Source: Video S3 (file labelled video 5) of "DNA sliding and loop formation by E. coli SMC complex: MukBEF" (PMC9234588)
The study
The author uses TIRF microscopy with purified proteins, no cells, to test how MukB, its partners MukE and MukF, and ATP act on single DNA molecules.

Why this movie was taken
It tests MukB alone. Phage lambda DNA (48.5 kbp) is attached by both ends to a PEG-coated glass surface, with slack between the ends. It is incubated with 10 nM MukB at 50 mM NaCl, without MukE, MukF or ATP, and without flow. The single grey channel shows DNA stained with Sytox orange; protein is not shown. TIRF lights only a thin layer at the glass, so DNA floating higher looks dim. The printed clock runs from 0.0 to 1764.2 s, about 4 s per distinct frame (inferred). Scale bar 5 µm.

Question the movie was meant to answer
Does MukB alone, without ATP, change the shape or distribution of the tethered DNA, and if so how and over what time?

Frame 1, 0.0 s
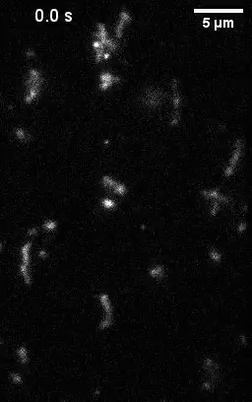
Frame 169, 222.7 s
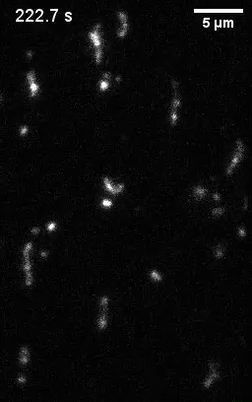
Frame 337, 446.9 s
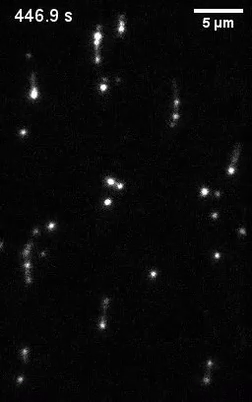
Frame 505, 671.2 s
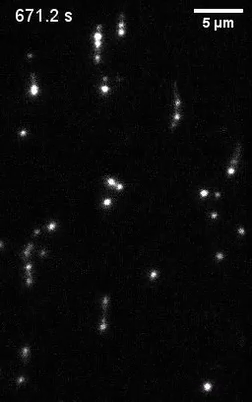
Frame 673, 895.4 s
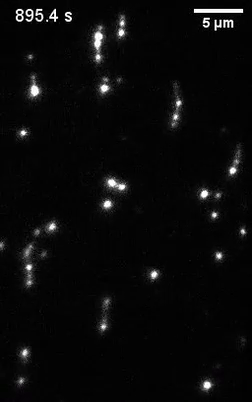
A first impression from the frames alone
DNA switches reversibly between an open coil and a compact spot before locking compact. Seen: the right-hand coil is a bright compact spot at 250.7 s, a broad dim cloud again at 298.8 s, and a compact spot from about 320 s to the end. The coil below the uppermost group also forms a focus and loosens (still at about 219 s) before it stays compact. Full loosening followed by permanent compaction is not simple monotonic accretion. Inference: early MukB bridges are few and reversible, and the molecule sits near a cooperative two-state (coil-globule-like) transition until enough MukB is bound to make the compact state last. The dwell times would then report nucleus size and bridge lifetime before commitment. Alternative: the open coil dips in and out of the thin TIRF layer.

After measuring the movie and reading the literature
DNA coils loosen again before MukB compacts them
Several loose DNA coils exposed to the protein MukB shrink and swell again before staying compact, but their sizes show no reliable sign of two separate states or of memory between pictures 4 seconds apart, so ordinary thermal wobbling that fades as the DNA compacts explains them more simply.

Two limits come first: no protein-free coil was measured, and MukB itself is not visible, so causes are inferred. Pictures are 4 s apart, so switching faster than about 12 s would be missed.

The event is real. The right-hand coil is tight at 252 s, a broad cloud at 300 s and tighter again at 304 s. Its area at 300 s is 345 px against 217±35 px in neighbouring frames, back in the range of the first 100 s. Other spots keep their size in that frame and total light falls only about 9%, so neither a focus jump nor a plain dip out of the TIRF layer explains it. A stricter rule applied uniformly flags this coil at 224 s but not at 300 s. By that rule, 5 of 7 coils with adequate contrast re-open fully at 10 nM MukB, and 2 of 4 at 100 nM. Two coils at each concentration do not, so re-opening is common in the hand-chosen sample, not universal.

The reading as a cooperative two-state transition is not supported. Areas show no two-state distribution in 17 of 18 coils; one reaches p 0.02, about what chance gives in 18 tests. No coil of 18 shows significant memory between frames. For the right-hand coil the tests reliably detect simulated two-state mixtures, dwells of 16 s would usually have been seen, and switching is as frequent as independent frames predict. Evidence the other way: one coil's peak intensity favours two components, though it drifts and saturates, the 300 s cloud is a 3.6 SD excursion, and this coil's scatter rises marginally in transition while two others fall.

The simpler account is breathing that fades. Coils fluctuate from the first frame, and DNA fluctuates in MukBEF+ATP and MukB+ATP movies without compacting. Peak variation in the two named coils falls from about 0.25 to 0.03, partly flattened by saturation.

The paper describes gradual compaction with a concentration threshold, destroyed by flow, and warns about floating DNA. Fig. 2A shows four stills, Fig. 2B traces another molecule, and Figs 1 and 3 add no re-opening. The nearest opened work proposes that cohesin stabilises thermal DNA loops that grow into reversible, ATP-independent clusters; similar clusters occur with other SMCs. Only the frame-by-frame re-opening with MukB alone is left as new, and a fluctuating coil gaining weak bridges should do that. Faster, unsaturated imaging with labelled MukB and a protein-free control would settle it.

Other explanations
1) Cooperative two-state coil-globule switching, the first reader's view (about 15%). For: full re-opening in 5 of 7 adequate coils at 10 nM, a concentration threshold in the paper, G's p 0.02, B's peak delta-BIC 19.4 (but that trace drifts and reaches the 8-bit ceiling; detrended Silverman p 0.61, area delta-BIC -8.9). Against: no area bimodality in 17 of 18 coils, no memory in 18 of 18, no dwell lengthening beyond trend in A, B or C. Not excluded: dwells under about 12 s, states that shift with MukB load, or averaging within an exposure (exposure time not found). 2) Axial dips in the TIRF layer as main cause (about 10%). For: total light varies by CV 0.17-0.18 in A before 200 s, and the author says DNA floats out of the field. Against: at 300 s area rises about 60% while light falls about 9%; area and light correlate weakly in 216-316 s (rho -0.32, p 0.11). It probably contributes. 3) Focus, codec or display artefact (about 3%): other spots stay compact at 300 s. 4) Photodamage or end detachment (about 2%): the coil returns to the same place; not tested further.

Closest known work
Nearest opened: PMC7875533 (passages): ATP-independent cohesin clusters on doubly tethered lambda DNA, stochastic thermal loops stabilised by bridging, reversible by protein removal or salt. Same assay and physical idea; cohesin, not MukB; spontaneous re-opening before commitment not seen in the passages. Left as new: only the frame-by-frame description of re-opening with MukB alone. PMC13539107 (opened, passages): several eukaryotic SMCs at 50 mM NaCl with Sytox Orange, reversible on washing. PMC4725763 (opened, passages): B. subtilis SMC clusters, lag, cooperative compaction on flow-stretched DNA; says MukB compaction starts without such a lag in earlier work. PMC8934648 (abstract only): MukB alone condenses nicked plasmid. PMC7407297 (abstract only): lambda DNA coil-globule transition in propanol. PMC9234588 (source, opened). Earlier MukB tweezers papers were searched for and not returned, so they were not checked.

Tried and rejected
Bimodality in area: 17 of 18 coils negative, G positive by Silverman only. Bimodality in peak: negative in A and C, delta-BIC positive in B with a drifting, saturating trace. With earlier windows in mmc6, coils g and i gave lag-1 0.33 and 0.31 and delta-BIC 1.5 and 4.6; in the later analysis g is 0.34 inside a 0.44 band and i is 0.06. Long dwells: none beyond trend. Growing fluctuations before collapse: marginal in A, opposite in B and (peak) D. Focus jump at 300 s rejected. Crops in a check were misplaced by about 25 px and discarded; a check replaces them. Corrected from the first version: the share of text read, and the by-eye count of 3 of 9 coils in mmc6, now replaced by the rule-based count.

